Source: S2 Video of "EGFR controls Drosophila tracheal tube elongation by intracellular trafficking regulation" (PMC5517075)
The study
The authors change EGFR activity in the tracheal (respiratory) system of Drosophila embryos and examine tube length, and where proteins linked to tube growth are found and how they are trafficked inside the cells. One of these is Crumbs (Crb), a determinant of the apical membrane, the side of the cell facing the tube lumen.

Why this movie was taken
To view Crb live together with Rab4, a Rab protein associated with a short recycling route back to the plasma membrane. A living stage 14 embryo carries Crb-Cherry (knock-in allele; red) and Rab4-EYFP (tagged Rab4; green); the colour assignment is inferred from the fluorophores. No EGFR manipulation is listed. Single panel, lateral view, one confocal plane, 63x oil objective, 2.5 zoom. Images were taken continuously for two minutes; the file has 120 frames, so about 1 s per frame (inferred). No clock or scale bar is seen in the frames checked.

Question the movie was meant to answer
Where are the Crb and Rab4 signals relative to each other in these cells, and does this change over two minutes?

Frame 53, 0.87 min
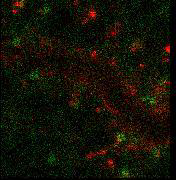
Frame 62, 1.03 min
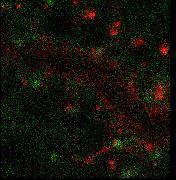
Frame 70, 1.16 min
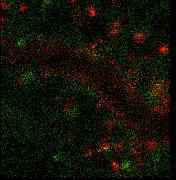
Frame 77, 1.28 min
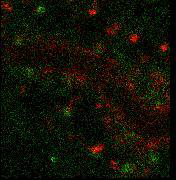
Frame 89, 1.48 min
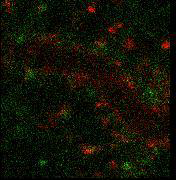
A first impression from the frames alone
Crb strands from two Rab4 compartments share an orientation and polarity, with Rab4 at the tube-facing end and Crb extending away from the lumen. Seen: at 0.87-1.03 min a thin Crb strand joins a Rab4 focus nearest the tube to a Crb lobe farther out. At 1.43-1.48 min another compartment has a beaded Crb strand pointing away from the tube, with weak Rab4 at its tube-facing end. The two strands run nearly parallel and roughly across the local apical band. Established: tracheal cells organise microtubules from the apical side, so plus ends would point away from the lumen. Inference: plus-end motors may pull Crb tubules basally out of Rab4 endosomes that stay apical. This is not the geometry expected of a tubule delivering Crb straight to the lumen, and suggests an intermediate step or a non-apical destination. Cautions: the second compartment briefly sent its Crb arm toward the tube at 1.28-1.31 min, the strand at 1.93-2.00 min lies at a different angle, and only two strands support the pattern.

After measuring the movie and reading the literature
Crumbs strand direction is not fixed
In one fly embryo, two thin strands of the protein Crumbs pointed away from the airway tube from a Rab4-marked spot for a few seconds, but one of the two had pointed toward the tube seconds earlier, so the proposed fixed direction does not hold.

Three tests the claim needs cannot be run on this file: membrane continuity in three dimensions, labelled microtubules, and motor impairment. A strict blind screen of 11 tracked Rab4 foci away from the tube found a sustained tubeward Crb arm in 2, an away arm in 0 and a reversal in 0. It misses both named strands, so it is weak evidence, but it supports no general rule, neither the first reader's nor mine.

What is seen. Both strands (2 of 2) exist. In compartment A, frames 53-63, a thin Crb link joins a Rab4 focus near the tube to an outer lobe, at 27-31 degrees where it segments cleanly; in B, frames 85-91, a beaded strand lies at 32-39 degrees. Crb lies on the far side of Rab4 in 10 of 11 and 6 of 6 asymmetric detections.

The shared polarity depends on the frames chosen. B carried its arm on the tube side in frames 77-81 and on the far side by 85-91; four frames of each exceed the 99% level of empty cytoplasm, along an axis I picked after seeing the movie. In A, the Crb lobe slid outward before frame 51, then in 64-78 Rab4+Crb signal ran outward along the same path and settled on the lobe. Lobe green rose from 28 to 42 while lobe red fell from 162 to 150, so this is not bleed-through. Rab4 therefore did not stay at the tube-facing end.

Orientation gives little support. All 19 S2 tracks lie across the tube, but 86% is expected from geometry, and neither S3 nor S4 shows an excess. No other movie has Rab4.

The explanation (inference) is transient two-way stretching and remodelling of a sorting endosome, about 55%. Separate vesicles meeting in one noisy plane, about 30%, cannot be ruled out. The nearest known result that I opened is a review describing endosomes that pause, elongate and reverse under opposing motors. In follicle cells both dynein and kinesin can carry Crb endosomes, and apical microtubule anchoring is reported in trachea, so single basal pulls by kinesin stay possible.

The source paper reports Rab4 on Crb endosomes and a Crb tubulation, and its Fig 7G model draws a Retromer/Rab4 tubule leading to the apical membrane; S4 and S6 add no strands. It does not report strand direction in what I read. What remains new is one change of side and one outward Rab4 transfer, in two compartments of one embryo.

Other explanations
1. Separate vesicles meeting, passing, fusing or crossing the focal plane: about 30%. For: beaded strands, gaps, the A lobe looks like a distinct body, Rab4+Crb signal later joins it, blind screen finds few sustained arms. Against: the A link stays coaxial over about 10 frames. Not separable in one plane.
2. First reader's model, plus-end motors pulling Crb basally out of Rab4 domains that stay apical: about 8% as a shared rule. For: 2 of 2 strands in the chosen frames; A lobe moves outward. Against: B tubeward in 77-81; Rab4 in A also moves outward; 0 of 11 tracks show a sustained away arm, although that test misses the named strands. Single kinesin-driven episodes are not excluded.
3. Noise, drift or bleed-through: about 7%. Drift in 50-92 is about 3 px in y and under 1 px in x; bleed-through is contradicted by; several B frames pass the null. Focus change remains possible for Rab4 gain or loss.

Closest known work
Nearest: PMC4071412 (opened, passages; review): endosomes pause, elongate as if under opposing forces and reverse; sorting tubules are motor driven; Rab4 is linked to dynein LIC1 and kinesin-2. Same kind of behaviour; differs in cells and cargo.
PMC5517075 (opened; source): same movie, Rab4 on Crb endosomes, Crb tubulation; no direction.
PMC7090908 (opened, passages): follicle cells, Crb moved apically by dynein and basally by kinesin when dynein is lost, Rab11 endosomes; differs in tissue, compartment and no strand dynamics in passages read.
PMC7438014 (opened, passages): Klp98A carries Wg endosomes apical to basal in wing disc, with Rab4 compartments mostly apical; other cargo and tissue.
PMC10597583 (opened, passages): cites apical anchoring of gamma-TuRC in trachea, the microtubule premise only.
Abstracts only, not opened: PMC4021352, PMC9845747, PMC10662051 (opposing motors, tension, reversals).
Left as new: one Rab4/Crb compartment whose Crb arm changed side, and one Rab4 signal that followed a Crb lobe outward, in trachea.

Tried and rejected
A check, green difference between blob ends: overall 0.12 sd within time-shifted nulls (-0.14 to 0.25), but it misses visible B 85-92, so not used as a null. A check, Rab4-centred offset: detects A and B; pooled result 35% away (other foci 27%; clusters 0-100%) is biased tubeward by nearby red band signal, and its time-shift nulls were cut off, so pooled values are not used. A check, loose S3/S4 orientation (67% of 81 S3 tracks within 45 deg): rejected after free-rotation selection and permuted normals in a check. S2 orientation, 19 of 19 tracks within 45 deg vs 86% with permuted normals: mostly image geometry, and not repeated. A check blind wedge screen: 2 toward, 0 away, 0 both, 9 none of 11; insensitive to both named strands. Drift code failed in a check and was rerun in a check. No pixel size, so no speeds in microns.

